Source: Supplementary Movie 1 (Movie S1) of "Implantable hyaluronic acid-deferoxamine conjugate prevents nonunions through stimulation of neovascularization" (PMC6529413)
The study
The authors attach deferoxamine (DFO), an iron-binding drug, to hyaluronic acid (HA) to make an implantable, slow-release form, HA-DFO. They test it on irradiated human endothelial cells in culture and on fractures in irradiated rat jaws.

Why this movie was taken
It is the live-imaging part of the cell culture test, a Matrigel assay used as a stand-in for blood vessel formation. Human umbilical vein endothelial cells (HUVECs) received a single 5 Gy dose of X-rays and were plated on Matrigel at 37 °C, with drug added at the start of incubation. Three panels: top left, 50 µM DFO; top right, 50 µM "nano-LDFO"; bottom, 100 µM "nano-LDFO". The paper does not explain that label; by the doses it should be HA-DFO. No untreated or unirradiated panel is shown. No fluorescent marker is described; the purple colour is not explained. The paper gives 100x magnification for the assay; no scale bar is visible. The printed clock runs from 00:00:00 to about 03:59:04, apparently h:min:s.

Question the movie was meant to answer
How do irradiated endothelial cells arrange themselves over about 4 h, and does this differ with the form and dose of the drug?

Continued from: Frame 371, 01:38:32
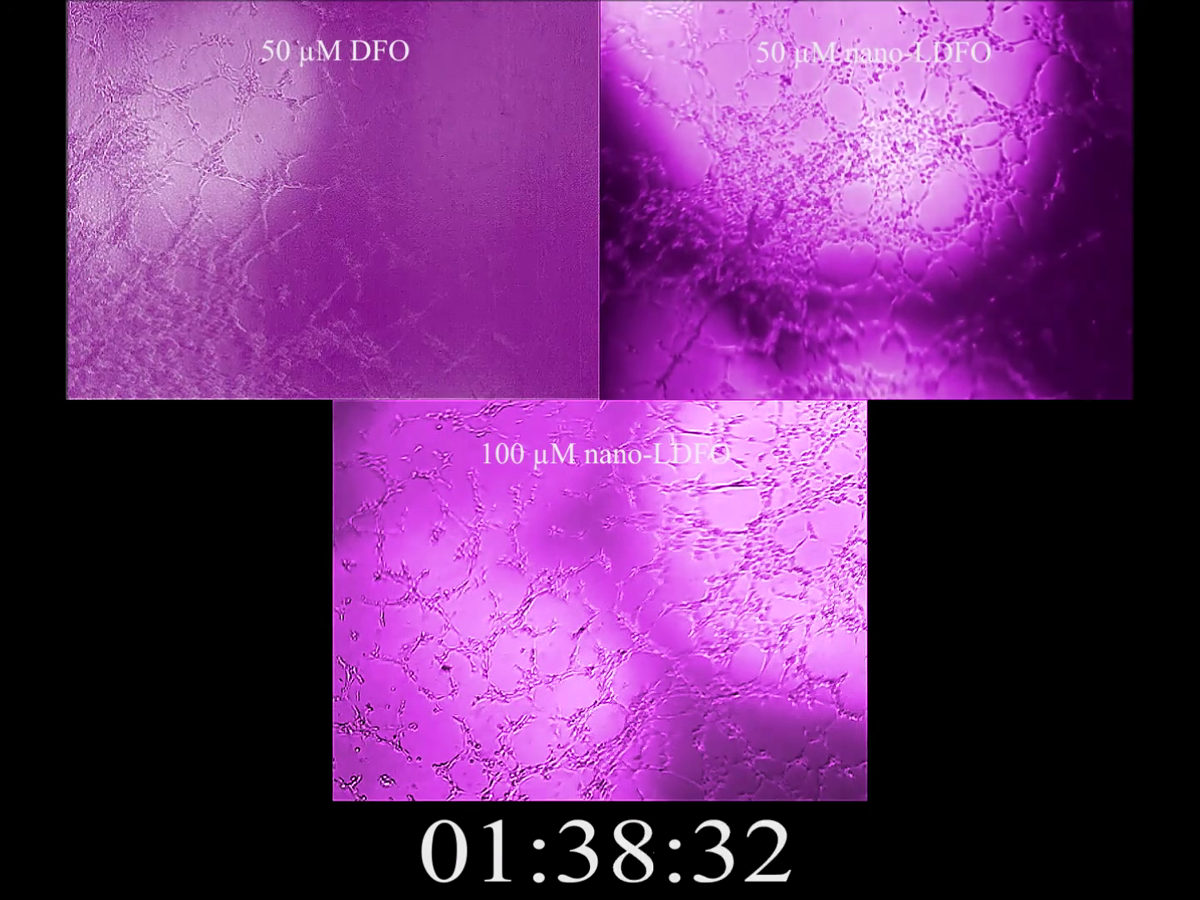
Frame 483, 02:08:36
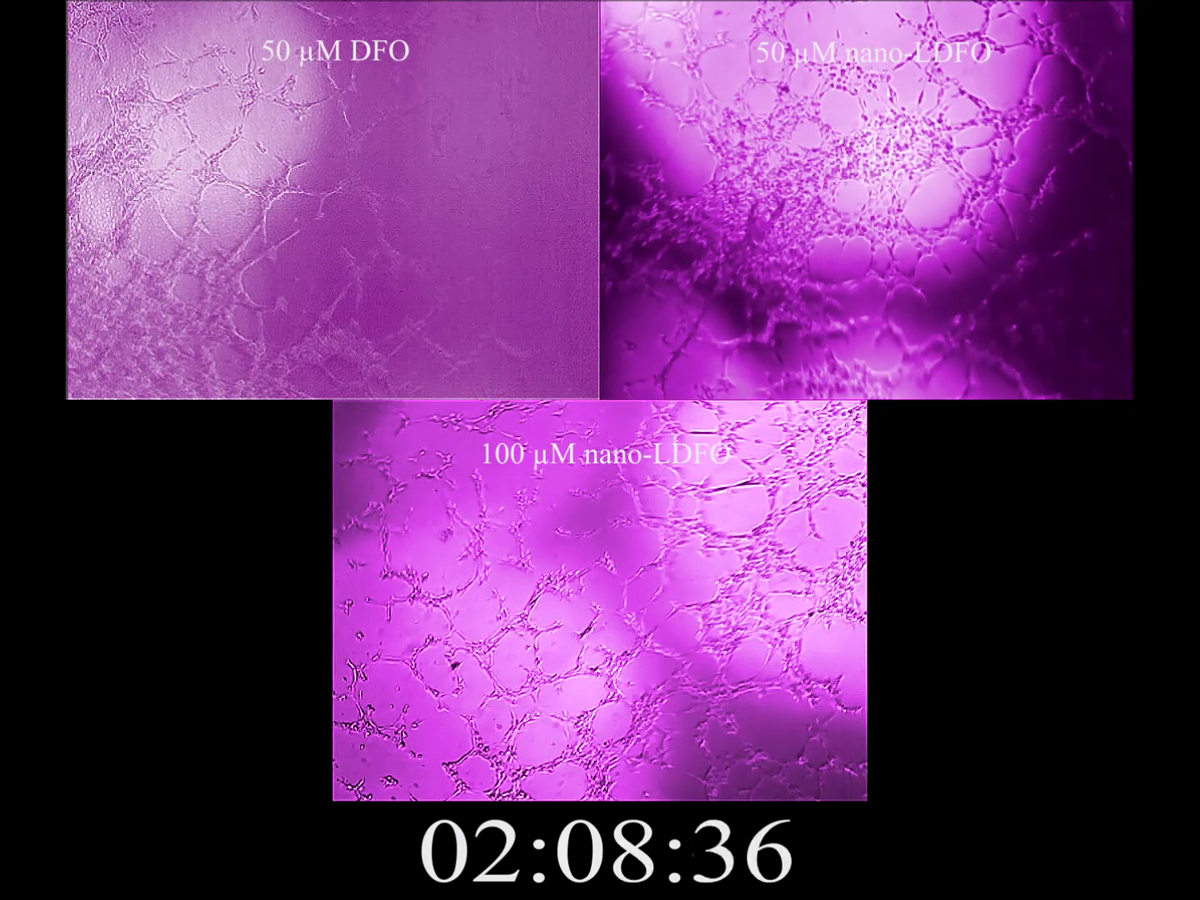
The irradiated endothelial cells are now reshaping the mesh more than adding to it, gradually over these 30 minutes. At 50 µM DFO, beaded cords become smoother and more continuous, and the gaps beside them become rounder. At 100 µM, cells gather into slimmer strands and compact branch points, clearing the polygons between them. Probably cells are elongating along the strands while actomyosin tightens them; curved gap borders fit pulling balanced by gel anchorage, but tension is not measured.

At 50 µM nano-LDFO, outer cells move about another cell diameter toward the crowded core, and rounded gaps widen within the contracting layer. One narrow gap in the row along the crowded margin instead shrinks as its two bordering strands approach. The rounded holes in the dense part of the DFO well also widen and sharpen. Hole-clearing therefore occurs with either drug form, supporting local density as its main cause. The nano-LDFO core keeps many rounded, unsorted cells, so it lags without having stalled. Sparse groups at 100 µM tighten but still end blindly, probably because neighbours are out of reach. The treatments still cannot be ranked.

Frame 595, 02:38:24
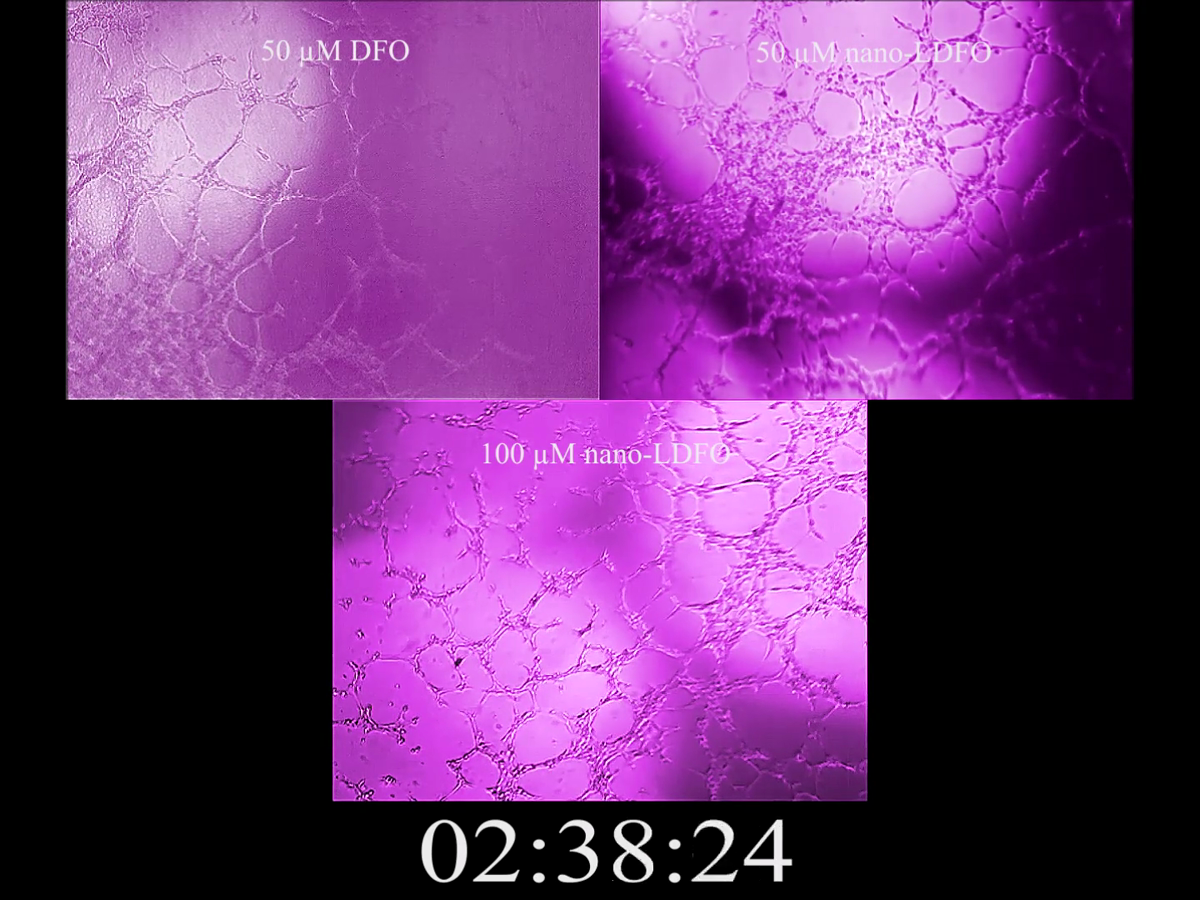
The irradiated endothelial cells continue consolidating their mesh, gradually over these 30 minutes, and still add an occasional link. At 100 µM, cells in the denser region gather into thicker, more continuous cords around wider, cleaner polygons. In the sparse region, cells bridge one side of a large open ring, so groups that looked too far apart can still connect. Other sparse clumps remain alone.

At 50 µM DFO, cords become better defined, and gaps at the edge of the crowded zone widen. At 50 µM nano-LDFO, outer cells still move inward by about a cell diameter, more slowly than before, while the core holds. The strands dividing the row of rounded gaps persist: the larger gaps widen, but a small one narrows further to about two cell diameters as its two bordering strands approach. Cell contacts therefore seem to hold under contraction, and the mesh coarsens by small gaps being squeezed while large ones grow. A slender rod of cells already lying free in one gap shortens to about one cell diameter, as would fit a contractile strand that has lost its anchors.

The core still holds many rounded cells. HIF-1α-driven changes are possible by now but unreported here, and the treatments still cannot be ranked.

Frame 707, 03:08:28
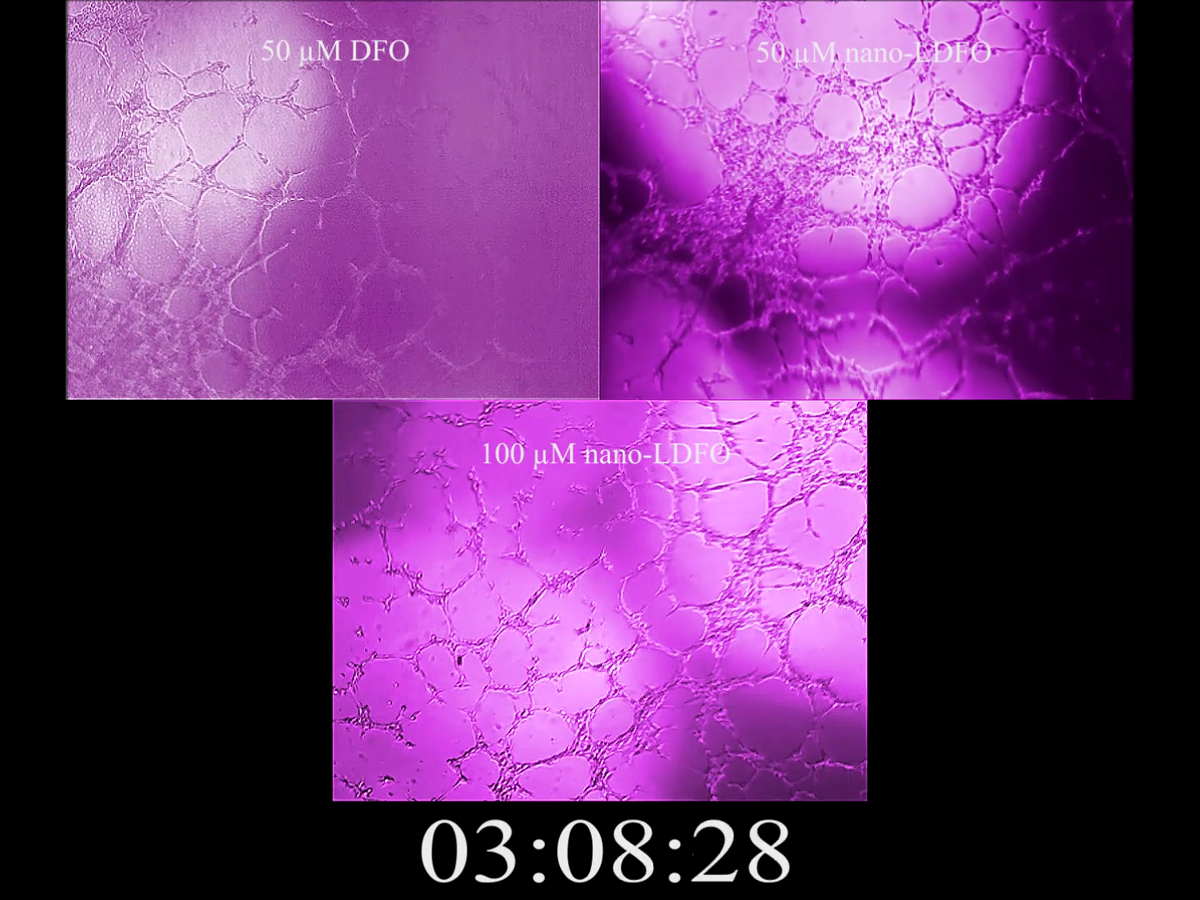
The irradiated endothelial cells are now mainly tightening and simplifying their mesh, slowly and without a sudden collapse. At 100 µM, cells in the denser region keep gathering into narrower, better-defined strands, so the polygons between them clear and widen. In the sparser region, cells line up across the remaining break in the large ring, which is now almost closed, so assembly continues where neighbours can still be reached. Single clumps farther out remain unjoined.

At 50 µM DFO, cells in the dim area beyond the clearest mesh also border large gaps, and these borders become easier to follow. At 50 µM nano-LDFO, the rounded gaps beside the crowded zone broaden. The small gap among them closes almost to a slit as the two strands beside it come together into what is nearly one cord. Mesh simplification here therefore comes from strands zipping together, with no partition seen to break. The inward movement of the outer cells has fallen to about half a cell diameter over these 30 minutes, so contraction is slowing. Probably the cells' pull is approaching the resistance of the gel and their contacts. The wells share this shift toward remodelling, which still does not separate drug form or dose.

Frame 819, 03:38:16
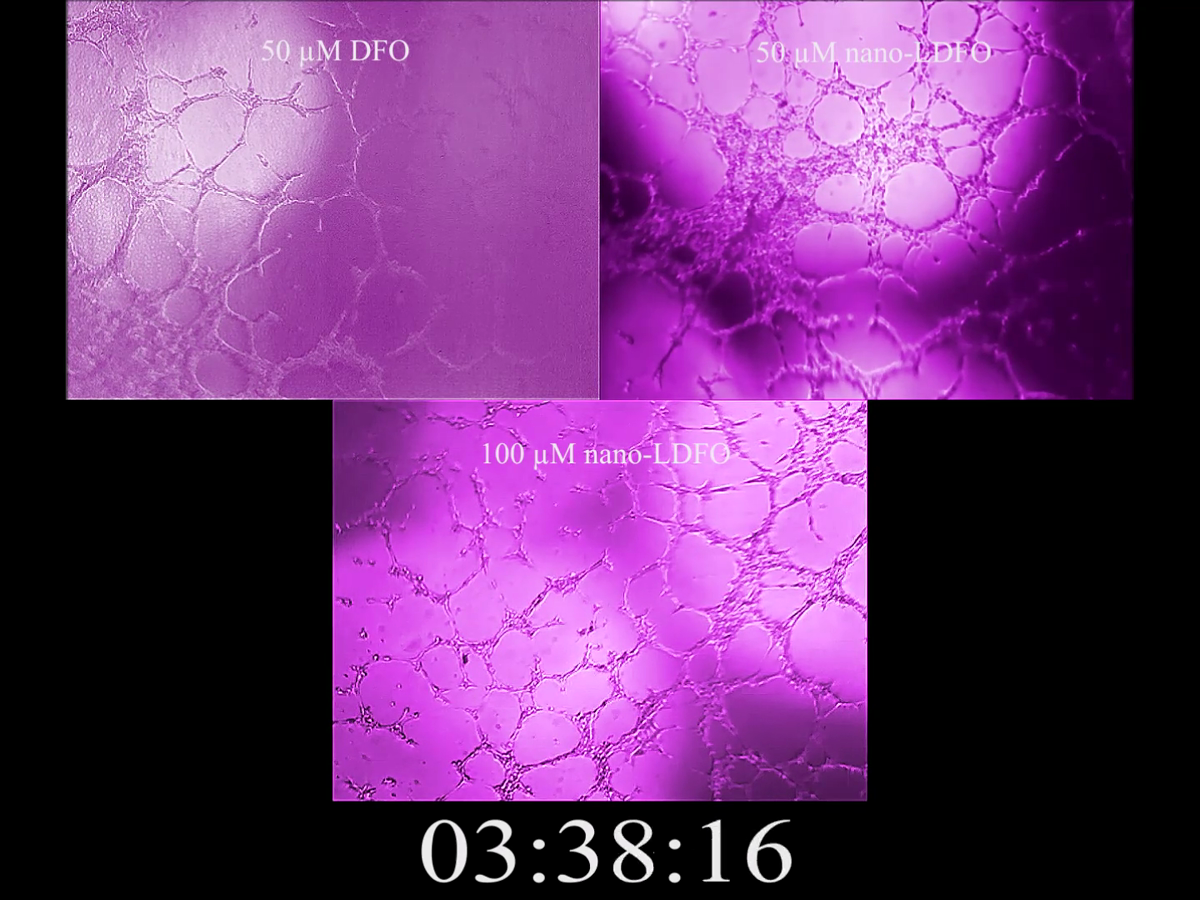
The irradiated endothelial cells keep remodelling an established mesh, slowly and with no abrupt collapse, but they still complete a link. At 100 µM, the main loops hold, and in the sparse region cells finish closing the large ring, now bordered all round by a thin cord. Even widely spaced irradiated cells can thus complete a loop, only later than crowded ones. Nearby clumps that lie farther off stay separate.

At 50 µM DFO, cords stay well defined around rounded gaps. Near the clearest mesh, some side branches fade or end in short forks while the main cords persist, which fits weak links detaching or being drawn in, although lost focus could mimic that. The crowded corner is too blurred to show how its cells are arranged. At 50 µM nano-LDFO, the largest round gap widens a little more, yet the core stays packed and outer cells move inward only slightly.

Probably actomyosin tension and gel anchorage are now nearing balance, so rearrangement is modest. The wells still cannot be ranked.

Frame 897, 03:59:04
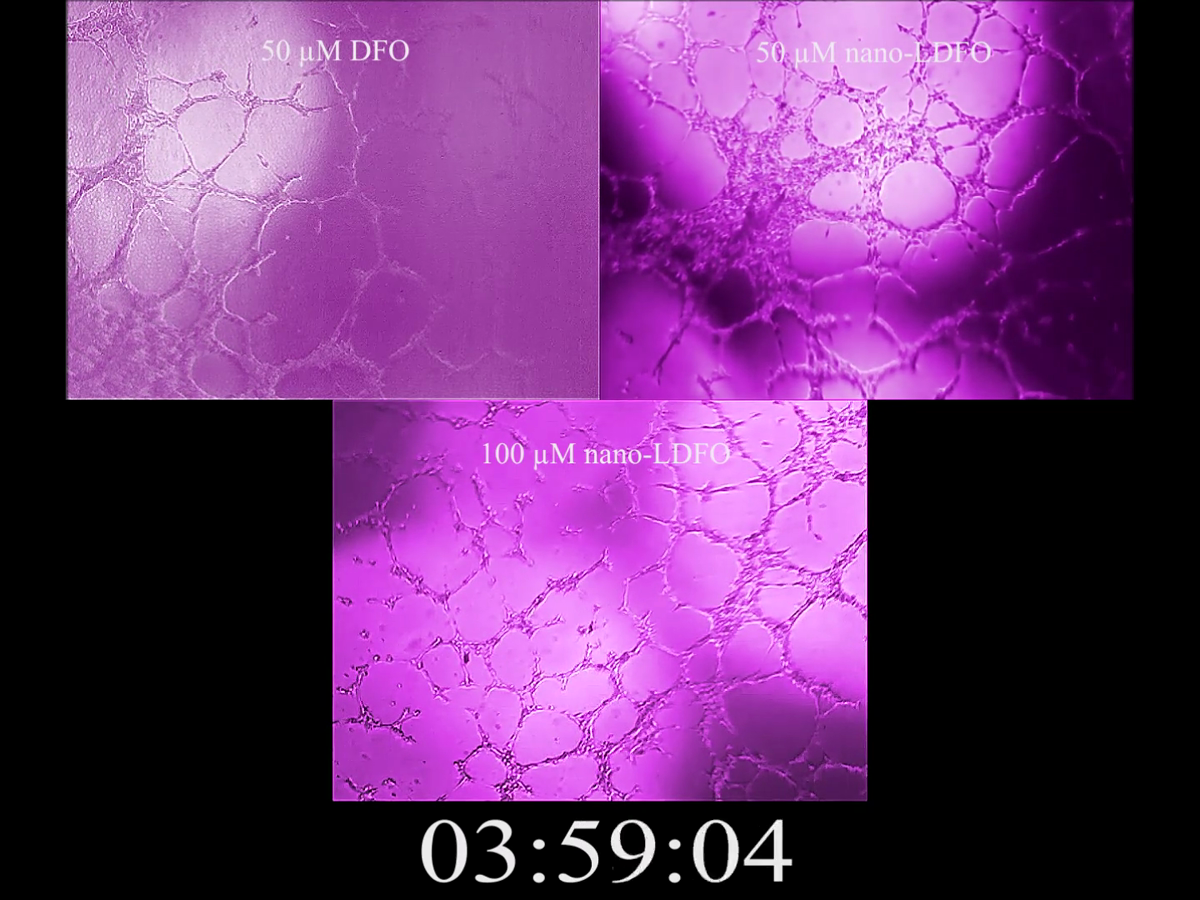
The irradiated endothelial cells end the four hours holding an established mesh, with only slow tightening over the last 21 minutes. At 100 µM, cells in the denser region draw slightly closer along their cords, leaving rounder, better-bordered gaps, while the main loops, the completed ring and the blind-ended branches in the sparse region stay. At 50 µM nano-LDFO, gaps shift shape slightly around a still-packed core, and the layer contracts toward that core by only about 1% in area, several times more slowly than at about one hour. At 50 µM DFO the main cords persist. Streaking in the DFO well's crowded corner shares one direction, so it is probably optical.

Slowing contraction with no collapse fits actomyosin pull nearly balanced by cell contacts and gel anchorage, though the frames measure no force. Irradiated cells thus assemble networks with either drug form and at both nano-LDFO doses. Uneven density, image quality and the missing controls prevent ranking the treatments or claiming rescue, and the movie does not show HIF-1α, lumens or later stability.

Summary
Irradiated endothelial cells on Matrigel behave as a self-organising mechanical system. From other work, they grip the gel through integrins, strain it with actomyosin and join through cadherin contacts; this movie shows the rearrangement, not those molecules or forces. At 00:00:00 the cells were single and mostly rounded. By 00:32:16 close neighbours had gathered into pairs and clumps, and by 00:44:48 to 00:53:44 into short, beaded, mostly blind-ended chains, including in the readable part of the DFO well. A first mesh appeared by 01:12:00 and most main loops by 01:38:32. Sparse cells built it by joining chains, whereas crowded cells cleared rounded gaps between them. At 50 µM nano-LDFO the outer cells also moved toward a nearly stationary crowded core, by about one cell diameter per 20 to 30 minutes at first. This shrinkage was fastest at about one hour and several times slower by the end. From about 02:08, cords tightened and large gaps widened, while one small gap was squeezed nearly shut. A large ring in the sparse part of the 100 µM field closed only after 03:08. No network collapsed. Slowing contraction probably means that pulling approached balance with contacts and gel anchorage.

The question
The movie answers the question partly. It clearly shows how irradiated cells arrange themselves: single cells (00:00:00) cluster (00:32:16), form chains (00:53:44), connect into a mesh (01:38:32) and keep a coarser, persistent one (03:59:04). This happens with free DFO and at both nano-LDFO doses, so neither form prevents assembly. It does not show whether form or dose matters. The authors' legend points to denser, better organised tubules with 100 µM HA-DFO at 2 h. At that time the 100 µM field does show the most widely readable mesh, but the wells differ in cell density and image clarity from the first frame, the DFO view jumped to a neighbouring part of the culture at about 8 minutes, much of that field is unreadable, and each treatment has only one field. Without untreated or unirradiated wells, rescue cannot be judged.

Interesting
First, local density seems to select the route: sparse cells join chains, while crowded cells open holes. In other Matrigel cultures, cell density decides between isolated clusters, a network and an intact layer, and holes are thought to open where contraction breaks the cell-gel layer (PMC6834294). I am fairly confident of the pattern, less of the cause. Seed known densities with and without a myosin inhibitor, and track gel beads.

Second, most main loops exist by about 01:38, perhaps before HIF-1α-driven transcription could contribute much. Drug effects might then fall mainly on later stability, or act through iron-dependent oxidative damage. Confidence is moderate on timing, low on mechanism. Compare pretreatment with addition at plating, image a HIF reporter with and without a HIF-1α inhibitor, and follow networks to 24 h with controls.

Third, the thin partitions between neighbouring gaps at 50 µM nano-LDFO mostly survive. The mesh simplifies when two strands close a small gap between them while larger gaps grow. In other cell types on Matrigel, narrow strands eventually break and retract so that holes merge (PMC6834294), so these contacts may be strong for their load, or four hours may be too short. Confidence is moderate for one clear row of gaps, low as a general rule. Use membrane and VE-cadherin labels with z-stacks, follow for 24 h, and cut bridges by laser to test tension.

